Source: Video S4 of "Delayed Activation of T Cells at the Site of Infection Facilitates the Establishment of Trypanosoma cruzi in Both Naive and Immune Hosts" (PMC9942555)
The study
The authors introduce fluorescent or luciferase-expressing T. cruzi, the parasite that causes Chagas disease, into the skin of mouse ears or footpads, and follow the parasites and the host immune response at the site of entry. T. cruzi has a motile trypomastigote form and a nonmotile amastigote form that lives inside host cells.

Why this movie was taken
It is one of a set of live recordings of infected ears made at different times after infection (20 min, 24 h, 4 days and 5 days); this is the 5-day one. The ear of a living, anaesthetised hairless mouse (SKH-1 backcrossed to C57BL/6) was injected with trypomastigotes expressing tdTomato and filmed with an Olympus OV100 in vivo imaging system. Single panel, one channel: red is tdTomato, carried by the parasites; the paper does not identify the individual red structures in the frame. Frame interval, duration and scale are not given, and no clock or scale bar is visible in the frames supplied.

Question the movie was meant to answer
What do the parasites at the infection site look like, and how do they behave, 5 days after infection?

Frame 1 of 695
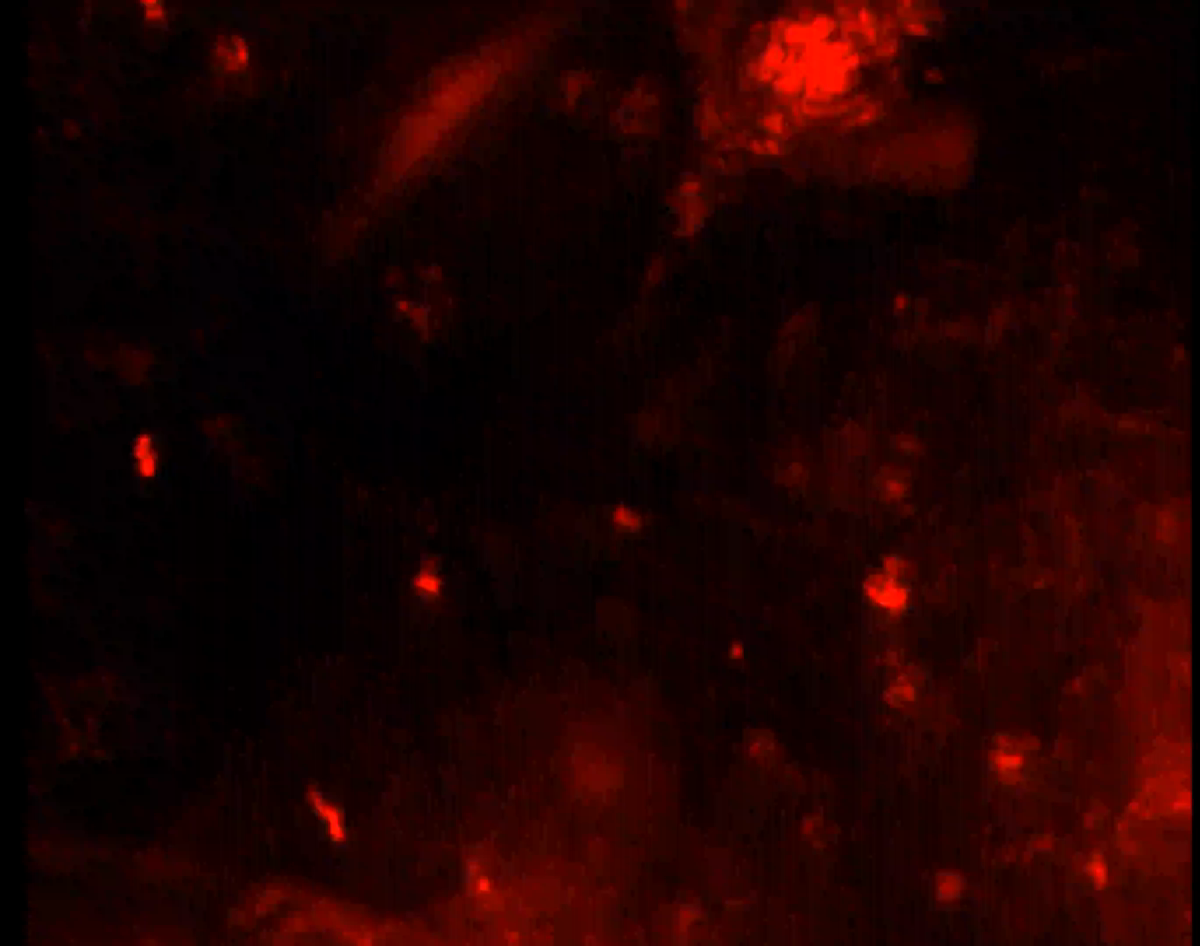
The dermis of this mouse ear has hosted tdTomato-expressing T. cruzi for five days, about the length of one round of intracellular growth. In other work, trypomastigotes swim with a flagellum running along an undulating membrane, enter host cells, escape the vacuole into the cytosol and become rounded amastigotes. These divide for roughly four to seven days, then turn back into trypomastigotes that break out and spread to new cells or the blood (PMC7112235). The movie therefore asks whether parasites here are still settled inside cells, moving freely, or both.

The infection now looks scattered and mixed. Near the lower left, one slender, slightly bent body has the shape expected of a trypomastigote, and a shorter one lies above it; both stand apart from any cluster. Elsewhere the tdTomato channel shows compact, lumpy groups that could be host cells holding several amastigotes. The large granular mass at the top may be a heavily parasitised cell or group of cells, but gland or follicle autofluorescence could contribute. The smooth, blurred spindle beside it and the diffuse haze are more likely hair, skin structures or out-of-focus signal than single parasites. A still frame cannot show which bodies swim; movement will be the test.

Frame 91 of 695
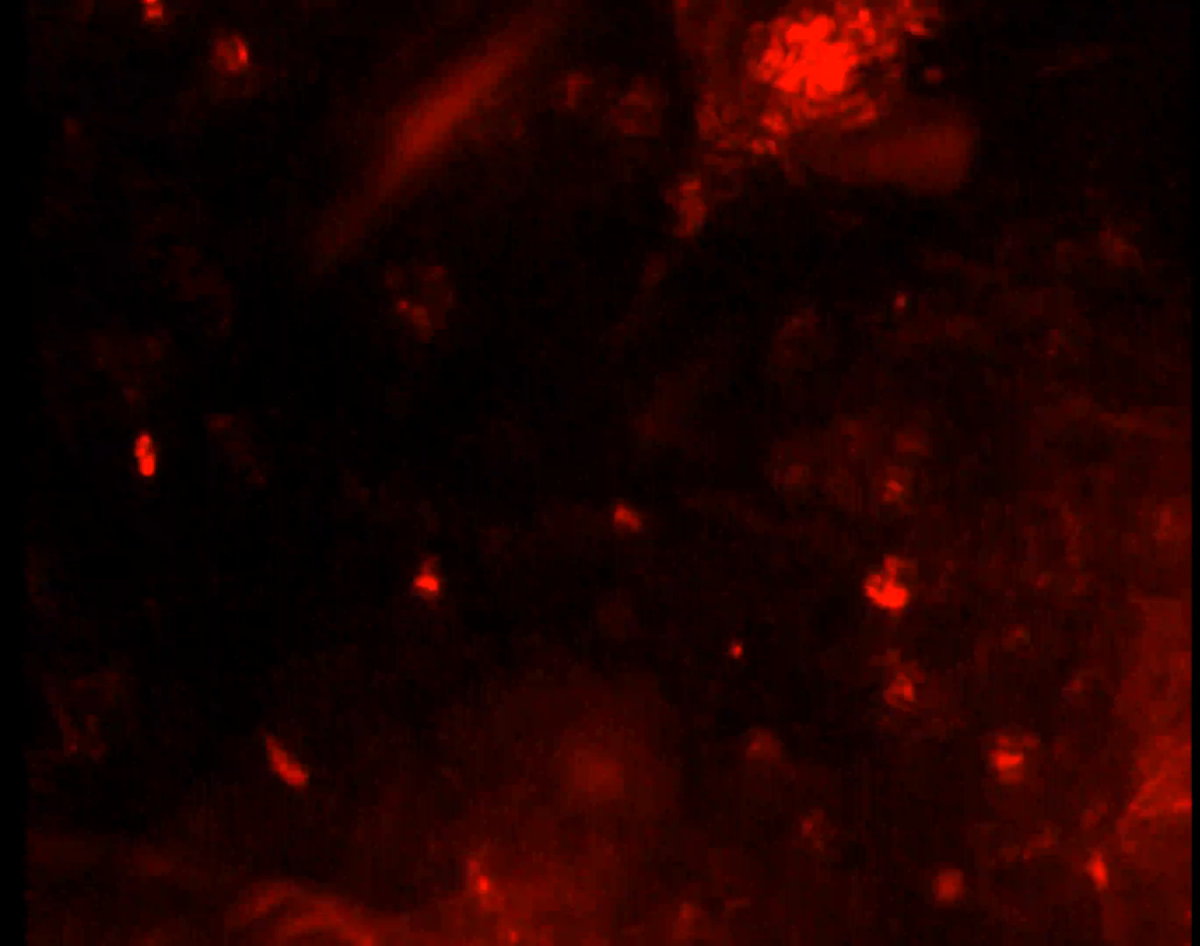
The slender body in the lower left is moving through the dermis by itself: it advances about one body length toward the ear tissue above and to its left, roughly along its own long axis, while neighbouring tdTomato-positive bodies hold their places, which rules out tissue drift. Its progress is gradual and slows toward the end. On the way it changes from a bent rod to a faint, curved body with a bright spot at the trailing end, then to a broader leaf shape, as expected if a flattened cell bends, rolls or tilts through focus.

This supports a motile trypomastigote, probably pulled by its flagellum at the leading end through resistant matrix; the flagellum itself is not resolved. A crawling leukocyte carrying parasite material remains possible, and without a time scale speed cannot decide.

The shorter, two-lobed body above it stays put, weakening its reading as a swimmer; it may be paired amastigotes or a trapped parasite. The lumpy groups are also stationary, consistent with intracellular amastigotes.

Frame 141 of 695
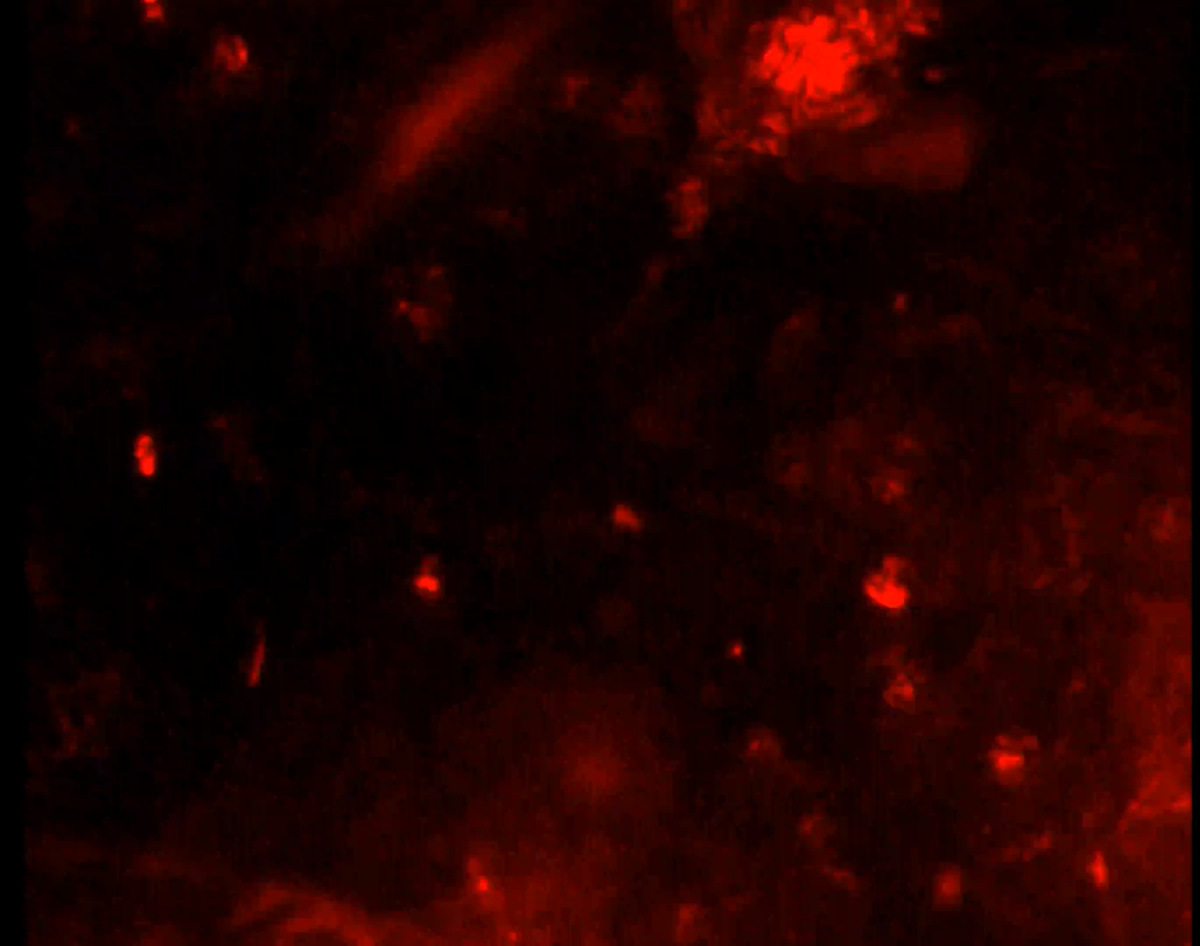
The trypomastigote-like parasite picks up its migration and steers as it goes. After its slow creep it soon advances steadily, covering a little over one and a half body lengths at about three times its earlier pace. Its path curves from up and to the left to nearly straight up, then slightly right. The tapered front turns first and the brighter rear follows, so the cell bends along its own track instead of being pushed sideways.

In other work, *T. cruzi* epimastigotes swim in the direction of their flagellum (PMC7522242), which fits the thin front seen here if trypomastigotes do the same, though the flagellum itself is unresolved. The parasite is probably threading between collagen fibres that redirect it. The body narrows from a leaf to a thin blade, probably as a flattened cell rolls edge-on. This persistently slender, flexible form makes a leukocyte carrying parasite material less likely.

The two-lobed body and nearby clusters remain in place, so motile and settled parasites appear to coexist within this patch of skin.

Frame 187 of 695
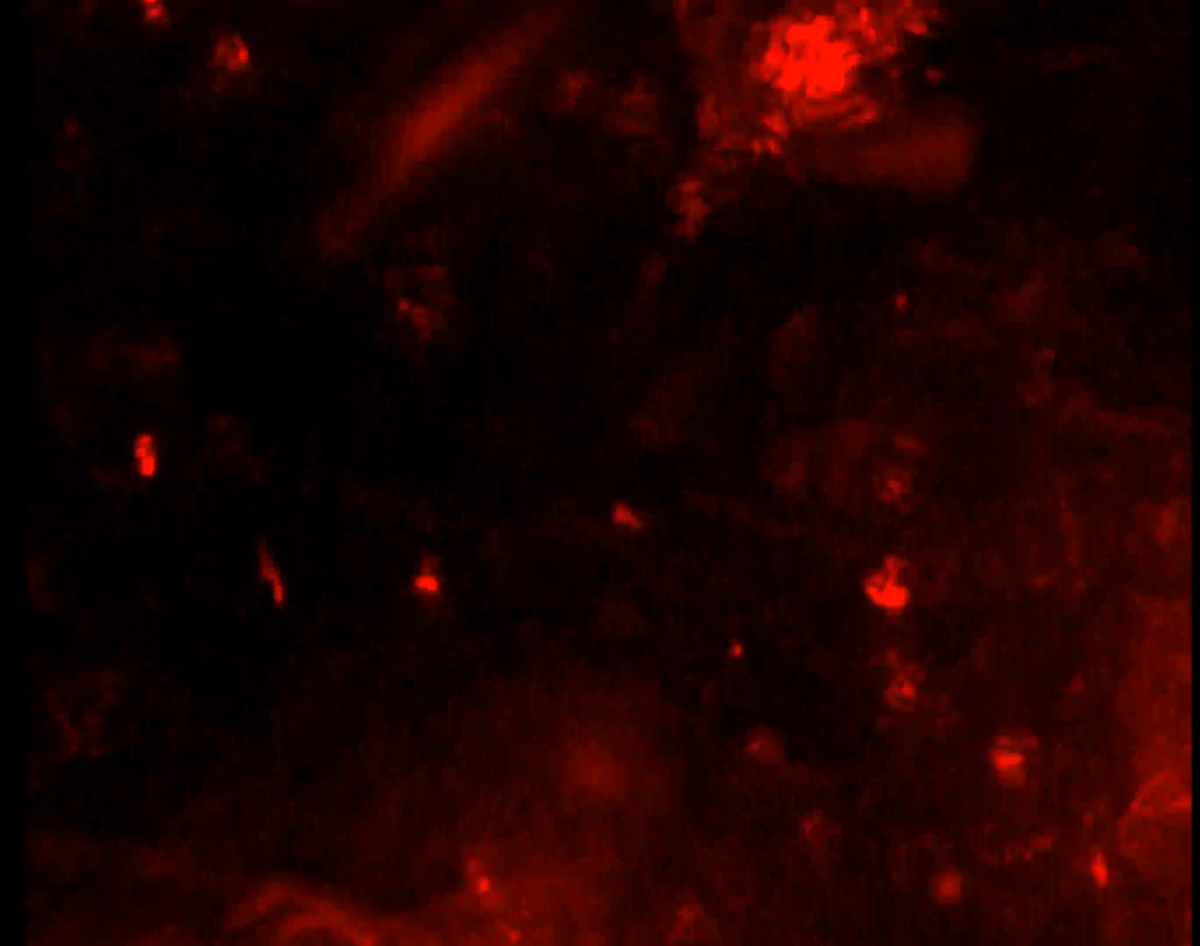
The trypomastigote-like parasite works through a tight S-shaped turn, advancing about one and a third body lengths. At first its front gains little ground while the bright rear keeps coming, so the body shortens and buckles. The front broadens and briefly looks forked, with one arm reaching right. The body then folds into a hook, the front pointing up while the bright rear still lies sideways. It straightens as it moves on, and the thin front swings up and to the left. The rear ends up roughly where the front lay during the fold, so the cell follows its own leading end around the bend.

A front that is held up and then redirected suggests an obstacle or narrow route between matrix fibres, with the flexible body bending to fit, though fibres are not visible. The fork may be a beating or folded front blurred within an exposure; it is not evidence of division, since a single slender body emerges. Probing by the flagellum is plausible but unresolved.

The two-lobed body and the compact groups again keep their positions, as expected of settled parasites.

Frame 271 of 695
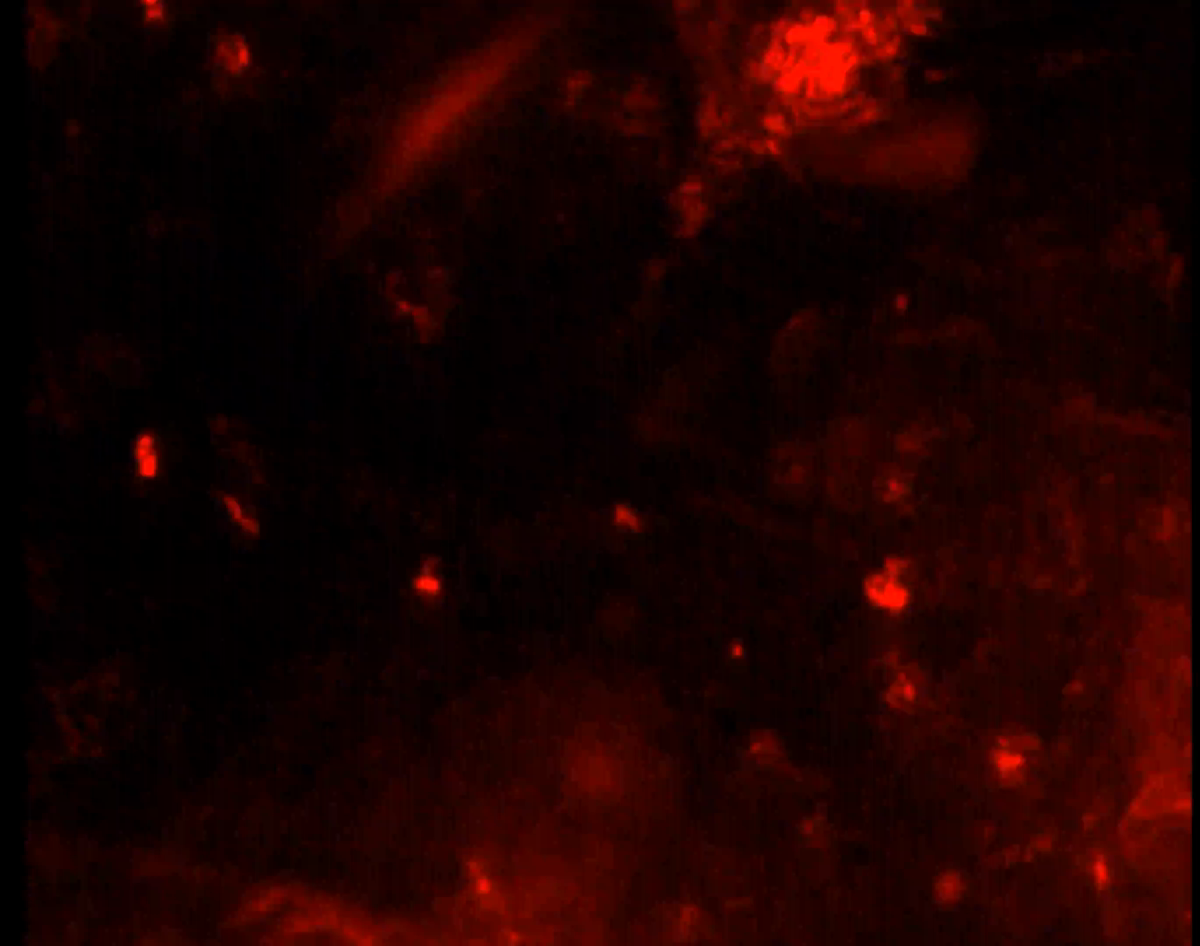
The trypomastigote-like parasite advances about one more body length, then stalls, so its pace remains uneven. At first it glides forward but slows as its outline shortens. Its thin front then reaches up and to the left, drawing the body out long, and the bright rear follows into line. For the final third of the interval it barely moves and holds a shallow, wavy bend. The shortening is probably a tilt in depth or a bend, since trypanosomes have a stiff microtubule corset under the membrane that allows flexing more readily than true contraction.

It halts beside a faint, lumpy patch that was already there. Matrix could be blocking it, or it could be touching a host cell, but the patch is unidentified and nothing here shows attachment or entry. An unseen flagellum may still be beating during the stall.

The two-lobed body and compact groups remain in place, so displacement is still confined to this one clearly tracked parasite.

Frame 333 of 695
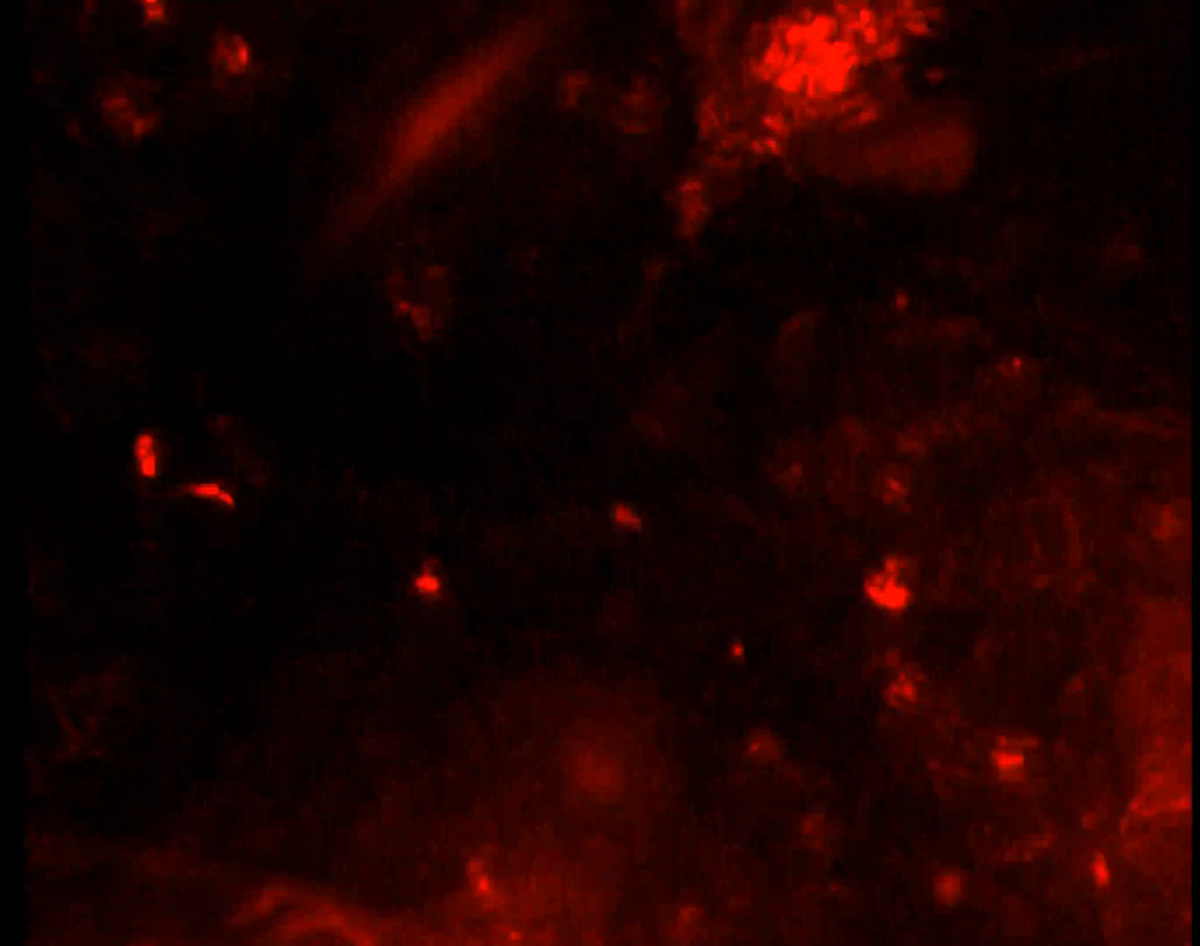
The trypomastigote-like parasite ends its stall by turning, so it skirts the faint patch rather than entering it. The thin front bends left first, curving the body into an arc. The brighter rear then swings up behind it, and the cell ends nearly sideways after advancing a little over half a body length. This slow, front-led turn fits a flagellum pulling a flexible body around an obstacle. It also weakens the idea that the stall was the start of host-cell invasion at that patch. The body brightens as it turns, probably because more of it lies in the focal plane.

Its front now points at the stationary two-lobed body, less than a body length away, but nothing shows attraction between them.

A lumpy patch near the upper left appears abruptly at the end, too fast for parasite growth. The bright bodies across the field stay equally sharp, so a host cell, perhaps carrying parasite material, has more likely moved into the focal plane than the focus itself changed. The established clusters have not moved.

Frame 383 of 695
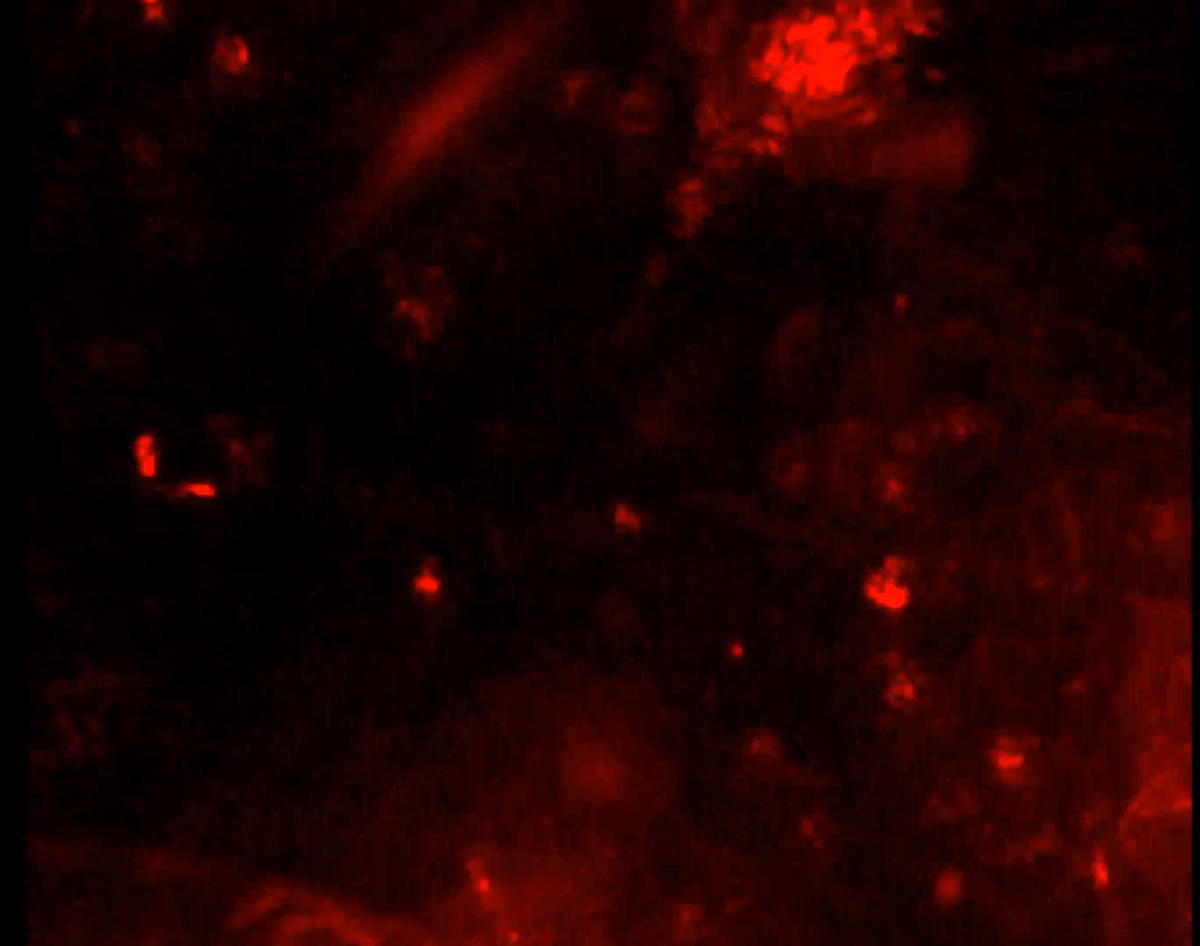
The trypomastigote-like parasite completes its turn, then nearly stalls again. Its bent, bright rear swings into line behind the front early in the interval, leaving a straighter, shorter-looking body. After that it only creeps, for a total gain of about a quarter of a body length. Its faint, tapered front now reaches almost to the stationary two-lobed body. The pause could be a block in the matrix or contact with that body or an unseen host cell around it, but neither parasite shifts sharply and there is no sign of attachment or entry. A flagellum may be beating at this thin front, but it is still unresolved.

The lumpy patch near the upper left fades as quickly as it appeared, so it was no new settled cluster. Later the faint patch behind the parasite brightens and turns lumpier. Bright clusters keep their sharpness through both changes, so separate host cells passing through the focal plane fit better than a shift of the whole focus. The established clusters still hold their places.

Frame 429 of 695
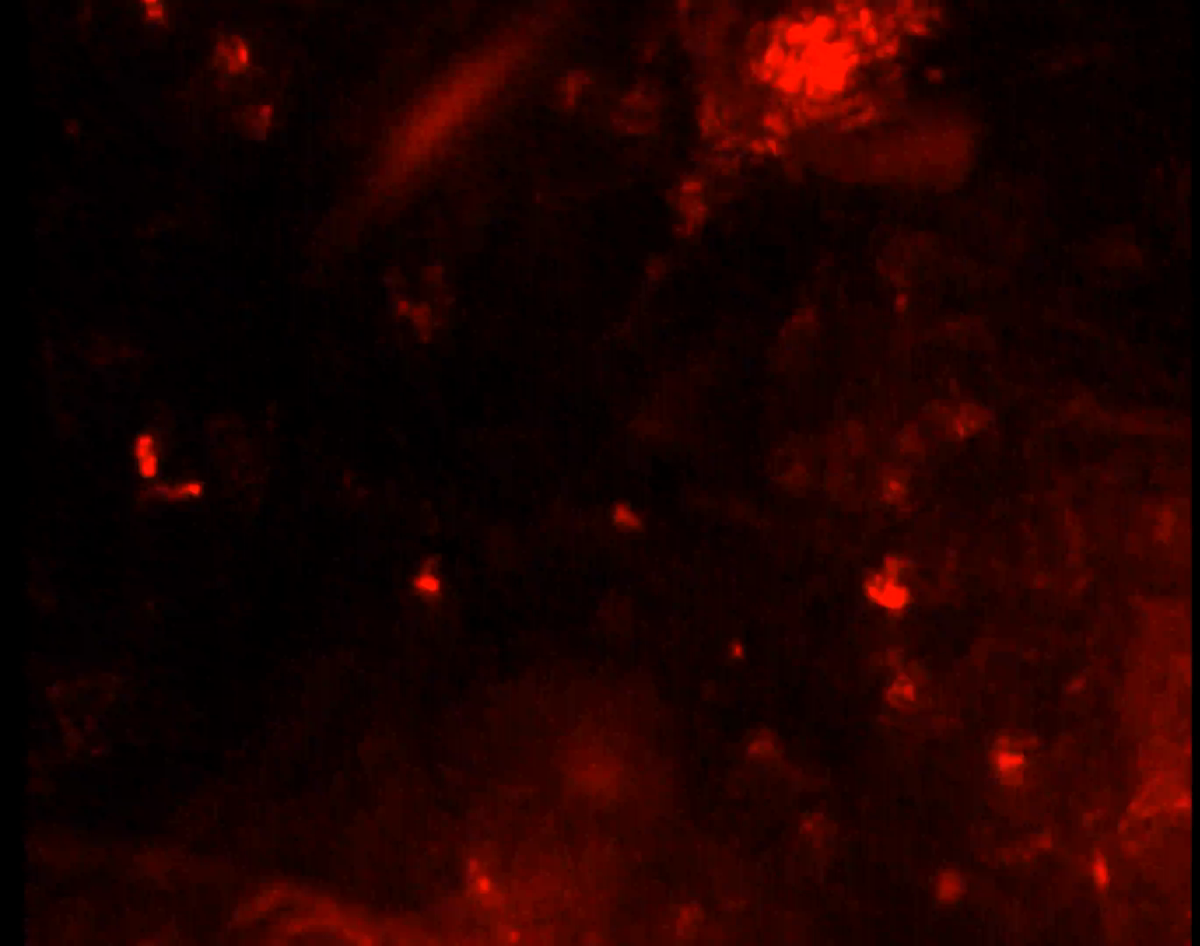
The trypomastigote-like parasite stays nearly stalled, then makes a small push at the end. Its bright rear barely moves for most of the interval, then shifts forward by a fraction of a body length, while the thin front becomes more distinct and reaches just beneath the stationary two-lobed body. The cell is straighter and more evenly bright along its length, so it has probably rolled or settled into focus as it extends. A beating flagellum pulling against tight matrix would explain this slow gain, but it remains unresolved. The two bodies may touch in projection, though they could lie at different depths, and the two-lobed body is not displaced.

The faint patch behind the parasite loses its extra brightness and returns to the dim, slanting outline it had when the parasite first halted there. It therefore looks like a fixed feature that something brighter briefly overlapped, perhaps a host cell passing through. A compact patch also appears abruptly near the upper left, again too fast for growth; with the established clusters equally sharp and in place, a migrating host cell explains it better than a change of focus.

